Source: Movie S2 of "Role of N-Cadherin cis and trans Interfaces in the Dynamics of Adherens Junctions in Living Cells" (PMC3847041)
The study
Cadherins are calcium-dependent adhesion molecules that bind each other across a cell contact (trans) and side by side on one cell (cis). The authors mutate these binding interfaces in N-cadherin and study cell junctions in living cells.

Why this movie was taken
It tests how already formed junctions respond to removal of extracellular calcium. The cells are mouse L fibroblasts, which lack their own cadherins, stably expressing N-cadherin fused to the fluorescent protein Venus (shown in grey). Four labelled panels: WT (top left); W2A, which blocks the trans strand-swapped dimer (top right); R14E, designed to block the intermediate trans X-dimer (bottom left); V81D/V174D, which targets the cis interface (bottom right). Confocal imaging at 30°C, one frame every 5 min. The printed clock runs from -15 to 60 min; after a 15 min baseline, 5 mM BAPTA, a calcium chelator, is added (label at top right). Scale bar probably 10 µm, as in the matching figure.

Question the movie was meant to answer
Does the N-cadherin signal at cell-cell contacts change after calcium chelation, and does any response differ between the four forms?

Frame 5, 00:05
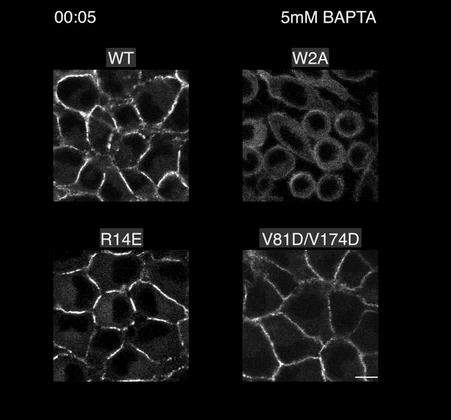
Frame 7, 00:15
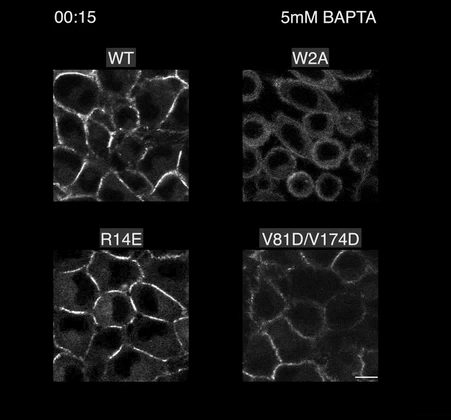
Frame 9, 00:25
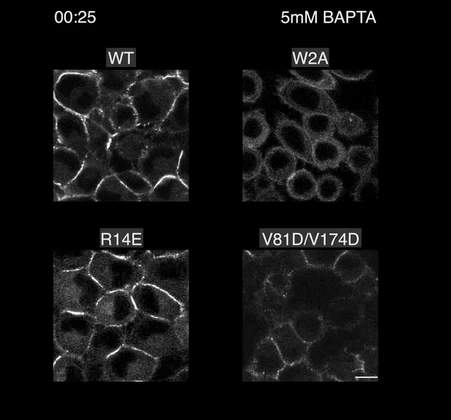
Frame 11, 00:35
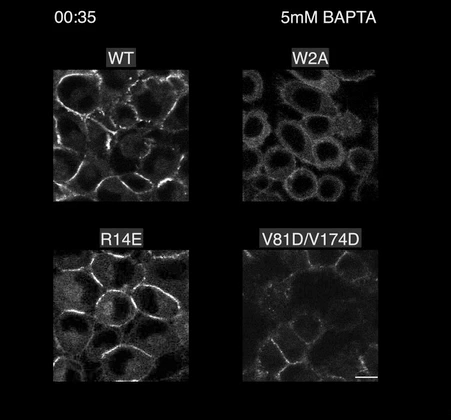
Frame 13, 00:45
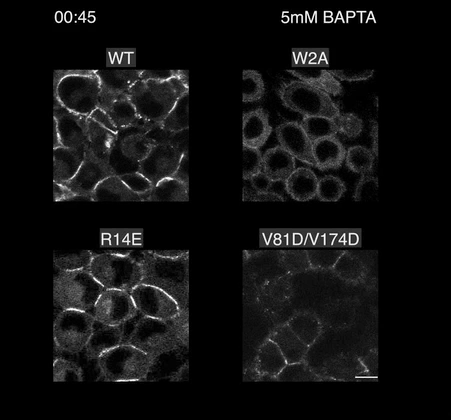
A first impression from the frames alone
Cytoplasmic N-cadherin signal climbs only in R14E, with a bright zone on one side of the nucleus. Seen: diffuse signal in R14E cell bodies rises, mainly between 00:05 and 00:25, then stays high, while wild type and V81D/V174D show no matching rise. It is uneven: the central cell is brightest on the side of its nucleus away from the oval cell, and the lower cell has a bright zone beside its nucleus. Inference: if strand-swapped R14E dimers cannot come apart, cells may clear them by pulling in junction membrane, which would collect in a juxtanuclear recycling compartment. Thicker contracting cells entering focus, or a display change, could also raise the signal.

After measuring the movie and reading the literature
R14E cell interiors brighten after calcium is removed
After calcium is removed, all seven measured cells carrying the R14E form of the adhesion protein N-cadherin keep brightening inside for most of an hour while normal-protein cells stop after an early step, but the movie cannot tell protein pulled in from the surface from cells rounding up and shifting in the imaged plane.

What cannot be tested comes first: the movie has no volume marker, z-planes, surface label or organelle marker, and one field per form. The cause of the brightening is therefore inferred.

What is seen is a two-phase rise. In the first two frames after BAPTA, cell interiors brighten about equally in R14E (mean +10.3, 7 of 7 cells) and wild type (+9.4, 6 of 6), and the other two panels brighten too. Afterwards wild type stays flat (+1.2), V81D/V174D is flat and W2A falls, while R14E climbs another 19-39 levels in 7 of 7 cells; 0 of 6 wild-type cells reach that range. The first reader was right about a climb peculiar to the R14E panel and wrong that the others show no early rise. It is not a display change: junction brightness, noise and dark gaps hold steady.

The bright zone beside the nucleus is not created by the treatment. In the one cell followed frame by frame it stands 24 levels above the distal cytoplasm at baseline, sinks to 9 at 00:05 and recovers to 38; the ratio goes from about 1.8 to 1.18 to 1.55. This regrowth counts against a uniform brightening and somewhat in favour of uptake.

Two explanations stay close. In the first (about 42%), cells retract and the section takes in more of an existing internal pool. Total in-plane light rises to 1.5 times baseline while junction ridges give up only 0.07 of it and the rest gains 0.57, and nuclear patches rise too. Against it, W2A cells round most and do not climb, and the central nucleus keeps its area for most of the hour. In the second (about 35%), R14E is pulled in from the surface. The timing overlaps the junction loss that the paper plots after 10 min, but the climb is visible by 00:10, no vesicles are seen leaving junctions, and the in-plane budget does not close.

Fig 5A shows the brighter R14E interior at 1 h, apparently in another field, without comment in the passages read; Figs 3, 5B, 5C and S2 measure only junctions. Fig S4B shows Hoechst nuclei looking brighter after BAPTA, which hints at an optical or shape change. Nearest known: cadherin and catenin in the perinuclear recycling compartment after junction dissociation (PMC2640460), and internalisation on calcium depletion (PMC1444913). X-dimer trapping promotes uptake of P-cadherin (PMC11779849), opposite to a simple prediction here. What is left as new is the two-phase time course. The authors' six-plane stacks could settle much of it: sum Venus per whole cell, with Hoechst alongside.

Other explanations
1. Uptake of cadherin from the surface (first reader), about 35%. For: late climb in 7 of 7 R14E and 0 of 6 WT cells; it overlaps the junction loss that starts 10 min after BAPTA; the zone sharpens from 00:05 in the one cell followed and looks granular; perinuclear cadherin after junction dissociation is known (PMC2640460). Against: in-plane budget fails unless membrane outside the plane is the source; the climb is already under way at 00:10, before the paper's mean junction loss; no vesicles seen leaving junctions; about 10 of the 36-level rise is the step shared with WT. Ectodomain Venus should dim in acidic endosomes (established knowledge).
2. New protein held back in ER/Golgi, about 11%. For: an existing zone brightens. Against: doubling in 25-40 min at 30 C is fast; not in WT.
3. Difference of this cell line or dish unrelated to the mutation, about 10%. One field per form; Fig 5A adds a second R14E view, possibly the same dish.
4. Display/gain change, about 2%: ridges, noise, gaps argue against it.

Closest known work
PMC3847041 (source, opened): same cells and treatment; Fig 5A shows but does not measure the brighter interior.
PMC2640460 (opened in passages): nearest known result. E-cadherin/beta-catenin accumulate in the perinuclear recycling compartment when LPA dissociates junctions in A431 cells. Differs: cadherin, trigger, cells, and it has a transferrin label.
PMC1444913 (opened in passages): calcium depletion internalises adherens-junction proteins with contractile rings in epithelia; wild-type E-cadherin.
PMC11779849 (opened in passages): trapping P-cadherin as X-dimer triggers endocytosis; this argues against extra uptake in an X-dimer mutant.
Left as new: the measured two-phase time course, with a late climb in R14E but not the other three panels. Searches returned no paper measuring it.

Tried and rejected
Gain/offset change and saturation. In-plane junction loss as the full source (gammas assumed). Zone newly formed by BAPTA (present at baseline). My own earlier claim that zone contrast simply falls (1.7 to 1.5) was too simple: frame by frame it drops to 1.18 and then recovers, with a larger absolute excess. My earlier use of rounding as sufficient was weakened by W2A, which rounds and does not climb. Zone contrast in c1, c3, c5 dropped because distal patches touched borders or other cells. c1 nuclear patch and WT w3 nuclear patch overlapped cytoplasm and were left out. V81D/V174D was not tracked per cell in the final test, panel percentile only. S3 and S4 not opened (spheroids, no chelation described).

